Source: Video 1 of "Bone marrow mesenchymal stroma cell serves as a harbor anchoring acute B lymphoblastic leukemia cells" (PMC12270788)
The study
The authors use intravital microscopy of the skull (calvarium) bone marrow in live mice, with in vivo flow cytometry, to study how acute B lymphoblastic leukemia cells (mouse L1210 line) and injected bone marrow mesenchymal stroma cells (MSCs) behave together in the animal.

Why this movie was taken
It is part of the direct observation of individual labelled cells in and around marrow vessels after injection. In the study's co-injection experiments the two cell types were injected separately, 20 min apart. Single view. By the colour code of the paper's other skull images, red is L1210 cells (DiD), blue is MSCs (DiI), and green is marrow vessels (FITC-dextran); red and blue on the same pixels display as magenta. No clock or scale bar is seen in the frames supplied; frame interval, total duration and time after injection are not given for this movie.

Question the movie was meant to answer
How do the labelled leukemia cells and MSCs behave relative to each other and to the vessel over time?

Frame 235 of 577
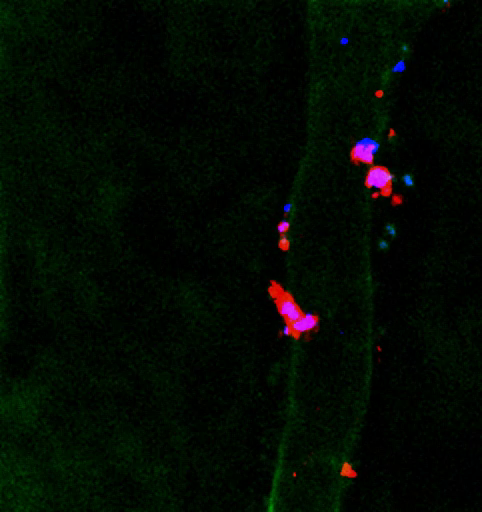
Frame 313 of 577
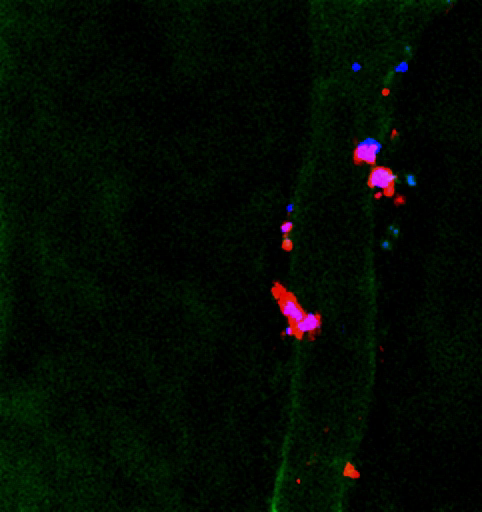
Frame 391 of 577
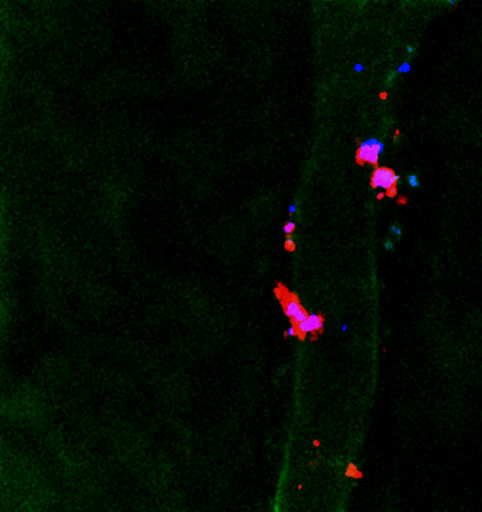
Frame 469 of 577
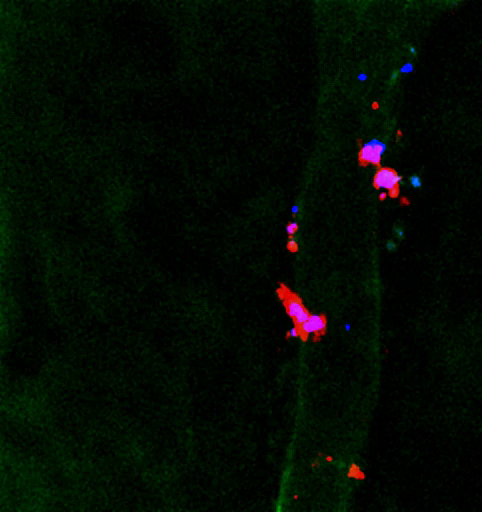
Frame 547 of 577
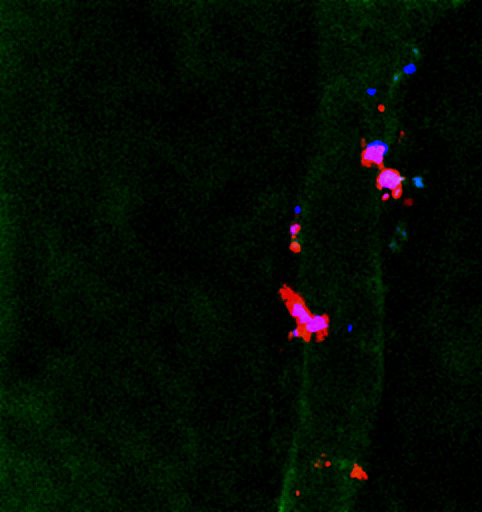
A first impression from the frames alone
A triple-signal spike forms on the outer face of a wall-held leukemia-MSC body and points at a perivascular DiI/FITC spot. Seen: at frame 1 the lower paired body is nearly round, and only a faint separate dot lies between it and the outer DiI/FITC spot. From about frame 198, and clearly by frames 297-577, its outer edge carries a tapered pale projection with DiI, DiD and FITC signal. The projection is aimed at that spot. The same spot becomes brighter and more compact over this period, while the two spots farther along the wall lose DiI. Inference: a perivascular phagocyte could be reaching through or around the wall and nibbling the cell, or the body could be sending a process outward as an early step of crossing. A dot already present between them could instead be coming into focus and overlapping the body in projection. The notes treated this body as unchanged, so this is the only candidate for directed activity across the wall.

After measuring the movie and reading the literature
Apparent cell spike is probably slow focus shift
A small pale point that seems to grow from a wall-held leukemia-MSC body toward a nearby spot sits on a patch present from the first frame, sharpens gradually without bridging the gap, and is more likely a slow change of focus or tilt than a cell reaching out, though one focal plane cannot prove this.

What cannot be tested comes first: this is one body in one focal plane, with no z-stack, no host-cell marker, and a body saturated in both cell dyes. The cause of the change is therefore inferred.

The first reader saw a spike form from about frame 198 on a wall-held leukemia-MSC body, aimed at a spot just outside the vessel, and proposed a phagocyte nibbling through the wall or an early step of crossing. The file holds 75 real images. After registration, a narrow pale point is indeed present late. The spot brightens, and the two farther spots lose DiI.

It does not form at frame 198. The point's DiI, the green patch and the spot change from the first image, and fit a start at frame 198 less well; the point's DiD does not discriminate. The green patch is on the same face at the start, one pixel from its final place. A faint DiI dot just beyond it fades as the point sharpens. The gap to the spot stays empty, and a synthetic bridge of only 20 grey levels would have tripled the DiI signal there. The spot is not more compact.

Some measurements go the other way. Brighter contours of the point advance 1-3 px, the edge control was only half-sensitive, and the spot moves almost one pixel inward. A short real extension is not excluded.

A slow change of focus or tilt is the best account, at about 70%. Of 28 unsaturated channel-peaks that kept their place, 7 rise, 10 fall and 11 are flat. Opposite changes in one channel exclude bleaching or display scaling as sole cause. The body's DiI profile widens on one side and shrinks on the other while its DiD centroid hardly moves. Yet most peaks on the opposite wall are flat, so a uniform depth shift is not shown; tilt or local rolling of the tissue may be involved.

Nothing supports nibbling: the spot gains no DiD and no host cell is marked. The supplement gives green as CD31-FITC, not dextran, so green spots are not evidence of dextran uptake. The paper's text and Fig. 1 do not mention the feature; Fig. S2B could not be opened. False process movement from axial motion is a known hazard (PMC7187339), and true transendothelial macrophage protrusions are known in skin (PMC4961461). It is filed as a probable artefact, with nothing new established.

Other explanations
1. Slow local rolling or deformation of the body or nearby tissue, without focus drift: about 12%. For: changes cluster on the right outer side, opposite wall mostly flat. Against: distant fixed dots along the right wall change too, (370,346) and (383,131). Not separable in one plane.
2. The body extends a short process: about 8%. For: contours in DiI and DiD advance 1-3 px in a narrow band. Against: patch and early dot already present, gradual from the start, no bridge.
3. Host phagocyte reaching to and nibbling the body: about 4%. For: spot outside the wall brightens, its centre moves 0.7-0.9 px inward. Against: gap empty by a controlled test, no DiD gain in the spot, no host marker. Loss from the body is untestable, since it is saturated.
4. Bleed-through or saturation makes the point look three-coloured: about 3%. A bright DiI cell in mmc4 has a green centre. Against: the patch reaches green 96 while the DiI-saturated body centre is 31-47.
Remaining 3%: undetermined.

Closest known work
Nearest: PMC7187339 (opened in passages), a review of intravital motion artefacts, warns that small axial movement misrepresents displacement of small processes. Same: the error inferred here. Differs: methods review, no leukemia or MSC data. Nothing is left as new.
PMC4961461 (opened in passages): skin perivascular macrophages protrude through endothelial junctions and capture blood-borne dextran and beads. Same: the biology the first reader proposed. Differs: skin, with markers and z-stacks.
PMC3625565 (opened in passages): infused human MSCs fragment and are engulfed by LysM+ cells in mouse calvarium. Differs: marked phagocytes, overt fragmentation.
PMC9619110 (opened in passages): autofluorescence marks highly phagocytic skin macrophages; an untested possibility for the spots.
Abstract only: PMC7318612 (z-motion correction).

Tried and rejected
Bleaching or display scaling as sole cause: rejected, same-channel changes go both ways. Frame repeats: 75 real images used. Sideways drift: registered out. Uniform depth shift: not supported, 11 of 28 peaks flat. Dye transfer: loss from the saturated body cannot be measured; spot gains no DiD; residual correlations with other traces 0.30 or less. Threshold-200 edge control failed, since grafts did not move it, so that contour is reported but not relied on. Autofluorescent spots: mmc3 has red-green-blue spots, but the spots here lack red, so unproven.

